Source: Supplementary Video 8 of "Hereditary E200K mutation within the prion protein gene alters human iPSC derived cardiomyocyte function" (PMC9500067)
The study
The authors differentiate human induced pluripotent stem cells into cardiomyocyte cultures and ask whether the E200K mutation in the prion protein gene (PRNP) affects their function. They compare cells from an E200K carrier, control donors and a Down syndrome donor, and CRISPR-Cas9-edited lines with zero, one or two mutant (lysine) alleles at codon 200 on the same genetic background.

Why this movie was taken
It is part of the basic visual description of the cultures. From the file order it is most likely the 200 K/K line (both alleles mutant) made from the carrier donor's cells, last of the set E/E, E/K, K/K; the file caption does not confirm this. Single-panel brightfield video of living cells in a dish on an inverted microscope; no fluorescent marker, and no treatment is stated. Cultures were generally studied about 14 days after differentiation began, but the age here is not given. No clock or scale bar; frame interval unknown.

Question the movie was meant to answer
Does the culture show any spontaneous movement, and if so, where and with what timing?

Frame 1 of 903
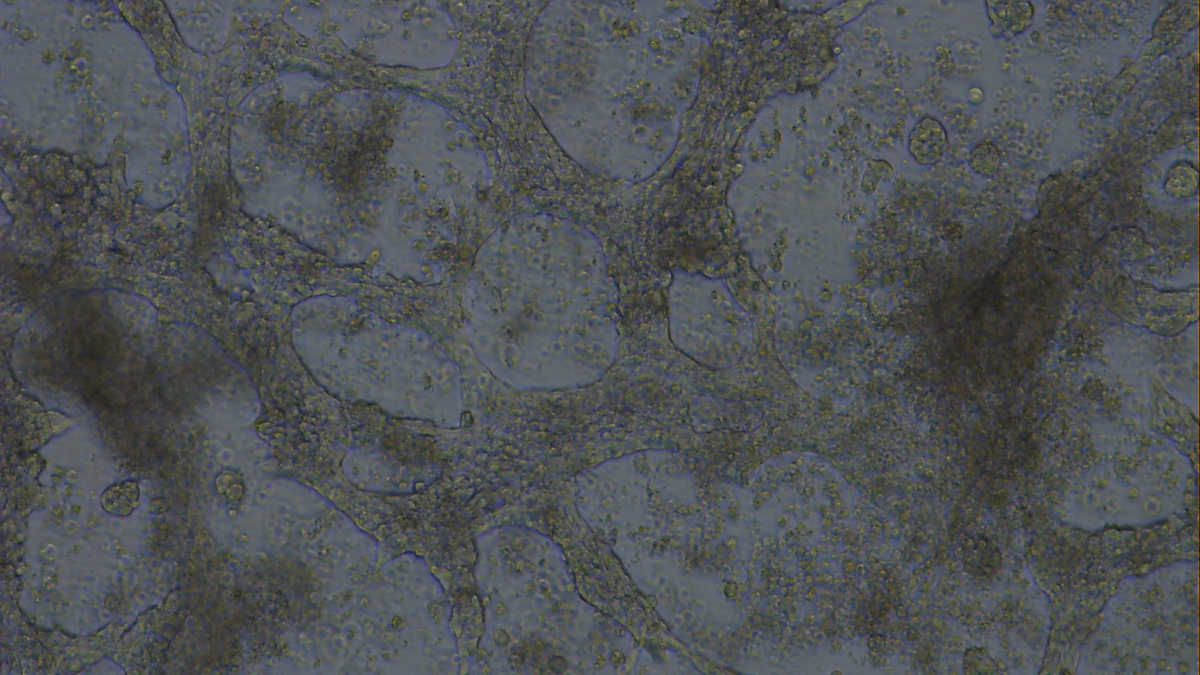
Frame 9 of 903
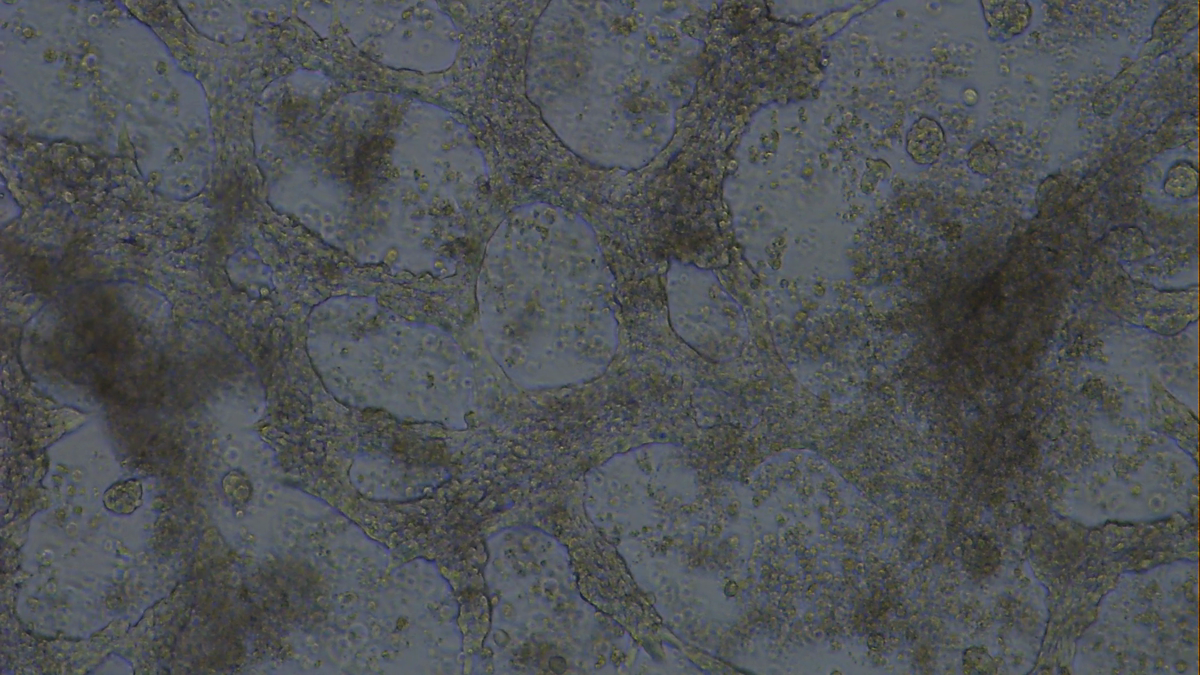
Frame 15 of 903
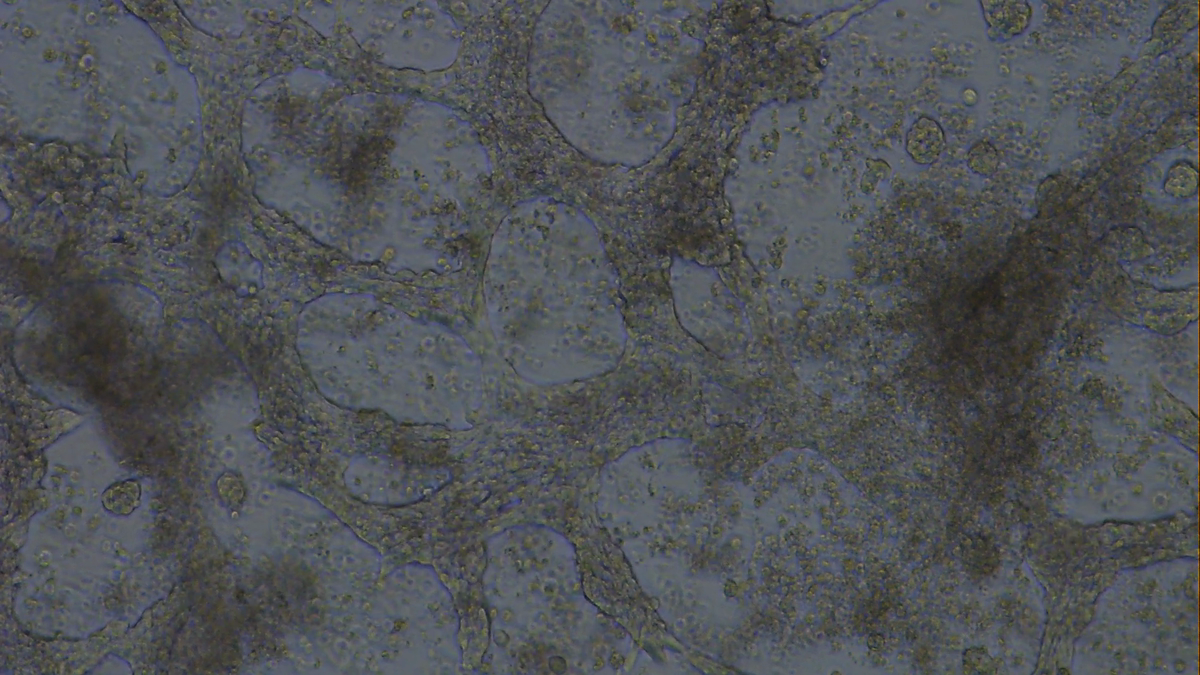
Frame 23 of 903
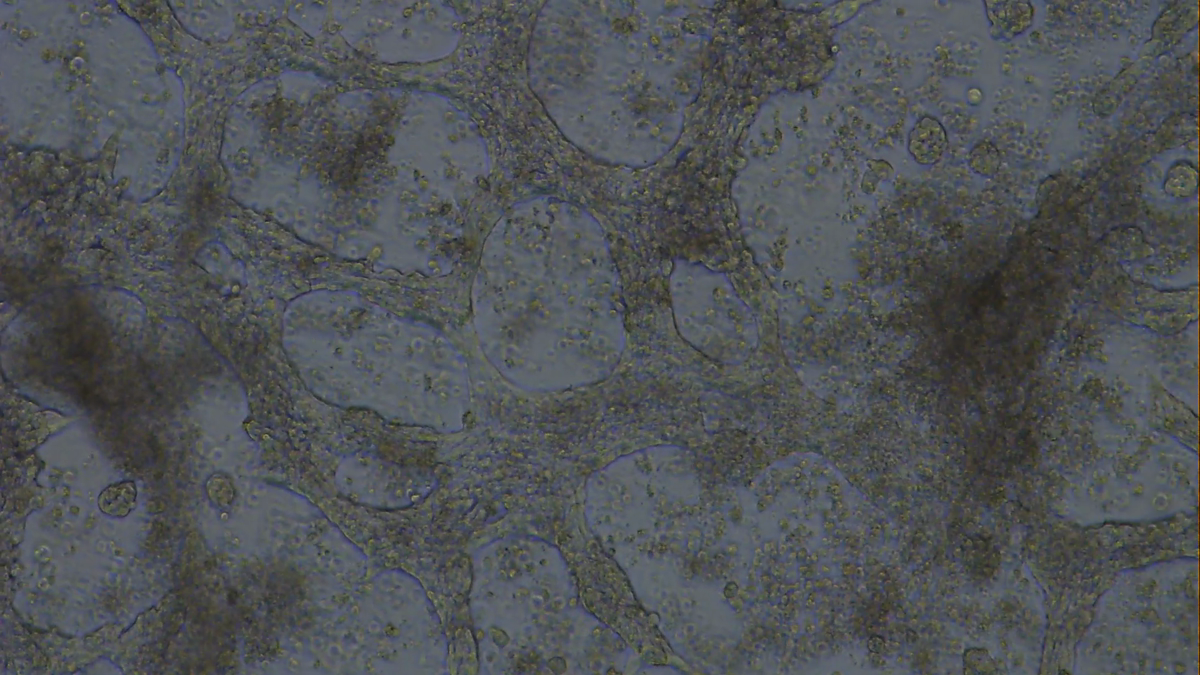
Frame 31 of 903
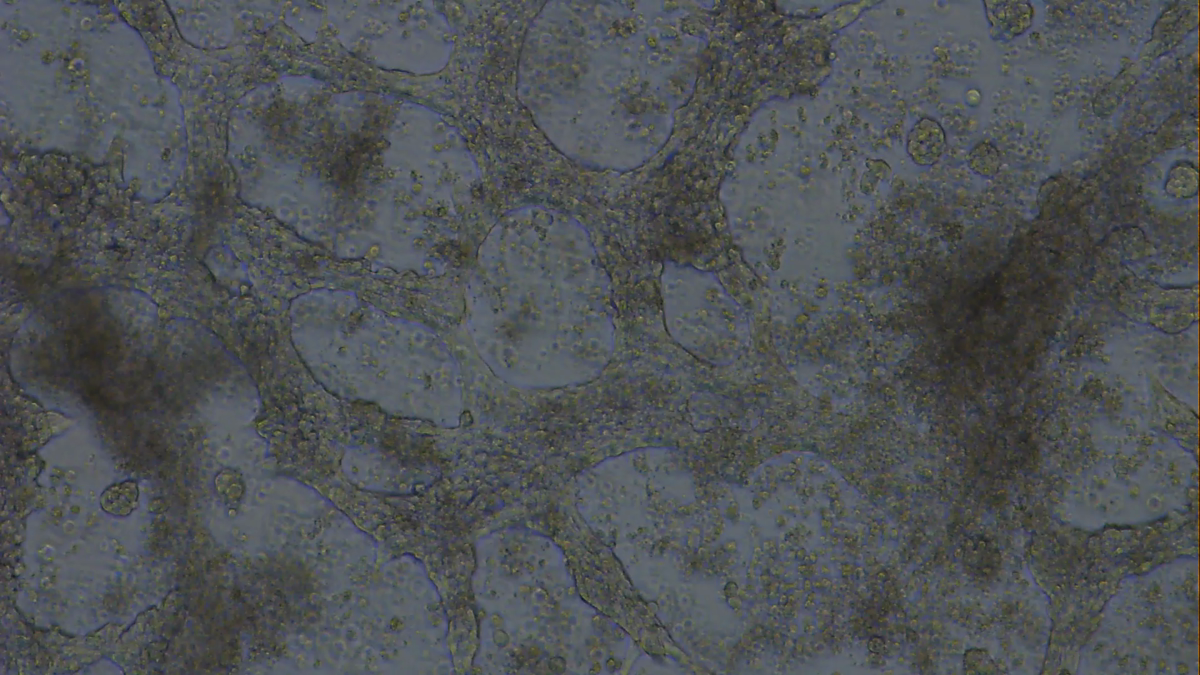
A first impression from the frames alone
The upper central cord repeats its travel every three beats while neighbouring left cords keep an even beat. Seen (recorded in the summary): this cord moves once per left-cord beat, but its travel follows a three-beat pattern, one repeat in about 92 frames. The left cords show no matching change in the kymograph, where beat size looks nearly uniform. Known: beat-to-beat alternation is usually period two and comes from calcium or action-potential recovery; period-three patterns are less common and can also arise when tissue responds to two rhythms in a near-integer ratio. Inference: this cord may get a second input that is active on only some beats, may have its own 3-beat calcium release cycle, or may be tugged by another region beyond the field. The far corner's 38 frames does not divide neatly into 92, so it is not an obvious source.

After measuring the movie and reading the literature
A slower neighbour tugs every third heartbeat
In one dish of human heart muscle cells, a strand is carried further on every third beat, most likely because a separate nearby patch that contracts once for every three beats pulls on it; whether that patch is truly coupled to the faster beat is untested.

First, the limits. No voltage or calcium signal was recorded, the slow region is not seen contracting, and two tests for coupling between the clocks gave no support (r = 0.48, n = 10; r = 0.21, n = 8). Why the ratio is three is therefore untested. Everything below is one movie.

The three-beat pattern itself is real. Block tracking gives a main beat every 30.6 frames and a separate line at 92.7 frames, strongest in the upper central cord. At four sites the same beat of three reaches furthest in 9 of 9 triplets, while in three left and lower cords the furthest beat is scattered. The difference can be seen by eye. It is graded rather than private to one cord: amplitude falls from 3.4 pixels to 0.5 across the central cords and is below noise in the far-left cord. "Big, middle, small" depends on the measure: trough to peak at one well-tracked site gives one small and two equal beats.

The best reading is two contractions adding together. After removing everything locked to the left beat, a smooth wave remains, once per three beats and longer than one beat. It also shifts where the cord sits between beats, in 9 of 9 triplets at one site. The same wave appears almost alone in the upper-right cord. As a predictor that cord beats the lower-right cord and corner at 65 of 65 overlapping tracking windows. Against this, it explains half or more of the remainder at only 25 of those 65, and some period-3 motion survives subtraction. A small intrinsic rhythm in the cord is therefore not excluded.

Ten slow onsets average 92.2 frames apart, a ratio of 3.0005 to the left beat, at a steady phase. Block, entrainment or coincidence could each give this; a published graft recording includes a trace paced near 3:1 without consistent delay.

The pattern was not found in 5 other movies, but only 2 are good tests: 0 of 120 and 0 of 152 moving blocks, against 58 of 357 here. The paper uses its videos only to show beating, and its supplement lists this file as the 200E/E corrected line, so the pattern should not be credited to the mutation. Integer ratios between human stem-cell heart tissue and faster muscle are already known. What is left as new is modest: a spontaneous example in one dish, and a warning that a neighbour's pull can imitate period-3 alternans in motion tracking.

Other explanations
1. Intrinsic period-3 calcium or action-potential cycle in the cord: about 12% as main cause. For: exact triplets (9 of 9); leftover period-3 motion after subtraction. Against: shared slow wave in a distant cord, shifted between-beat position. Calcium not imaged.
2. Lower-right corner as source: under 3%. About 38-frame period early; best predictor at 0 of 65 windows.
3. Lower-right cord as source: under 5%. Extra beats near 107, 185, 299 and 375 while the slow clock keeps 90-94-frame steps; best predictor at 0 of 65 windows.
4. Stage motion, drift, repeated frames: under 2%. No f/3 in the left cord; no repeated analysed frames.
5. On timing only: independent slow pacemaker whose ratio happens to be near 3, about 30%. For: both coupling tests inconclusive (r = 0.48, n = 10; r = 0.21, n = 8); PMC12477673 shows one 3:1-paced trace without a consistent delay. Against: constant phase over ten cycles; but at a ratio this close to 3 little drift is expected in ten cycles either way.

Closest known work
PMC12477673 (passages opened), nearest: hiPSC-cardiomyocyte mini-tissues grafted in rabbit heart entrain to it at 2:1, 3:1 and 4:1 for short periods. Same: hiPSC-cardiomyocyte tissue activating once per three beats of faster muscle. Differs: rabbit host, calcium measured, intermittent; movement was corrected as artefact rather than studied. PMC12900431 (passages opened): iPSC-cardiomyocyte phase response used in a parasystole model that infers 2:1 and 3:1 locking from patient records. PMC8920264 (passages opened): in 2D stem-cell cardiomyocyte cultures the pacemaker region moves and can briefly sit in two corners; two sites in one dish, but no integer ratio reported in those passages. PMC5797104 (opening only): cardiomyocytes entrained by a mechanical probe. PMC11604727 (opening only): history of group beating/Wenckebach. Left as new: one spontaneous example within one culture, and that a neighbour's pull imitates period-3 alternans in motion tracking.

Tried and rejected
Corner and lower-right cord as sources (0 of 65 windows). Stage motion. Left pacemaker modulated by the slow beat: intervals 30.8/30.9/30.4 frames by class, SD 0.68, no convincing difference. Coupling tests: joint wander r = 0.48, n = 10 and interval match r = 0.21, n = 8; neither supports coupling, neither excludes it. Cord size as a simple big/middle/small excursion: fails when measured trough to peak at (720,126). Video 1 as a multi-rhythm repeat: spectra suggested it, traces show one irregular rhythm.

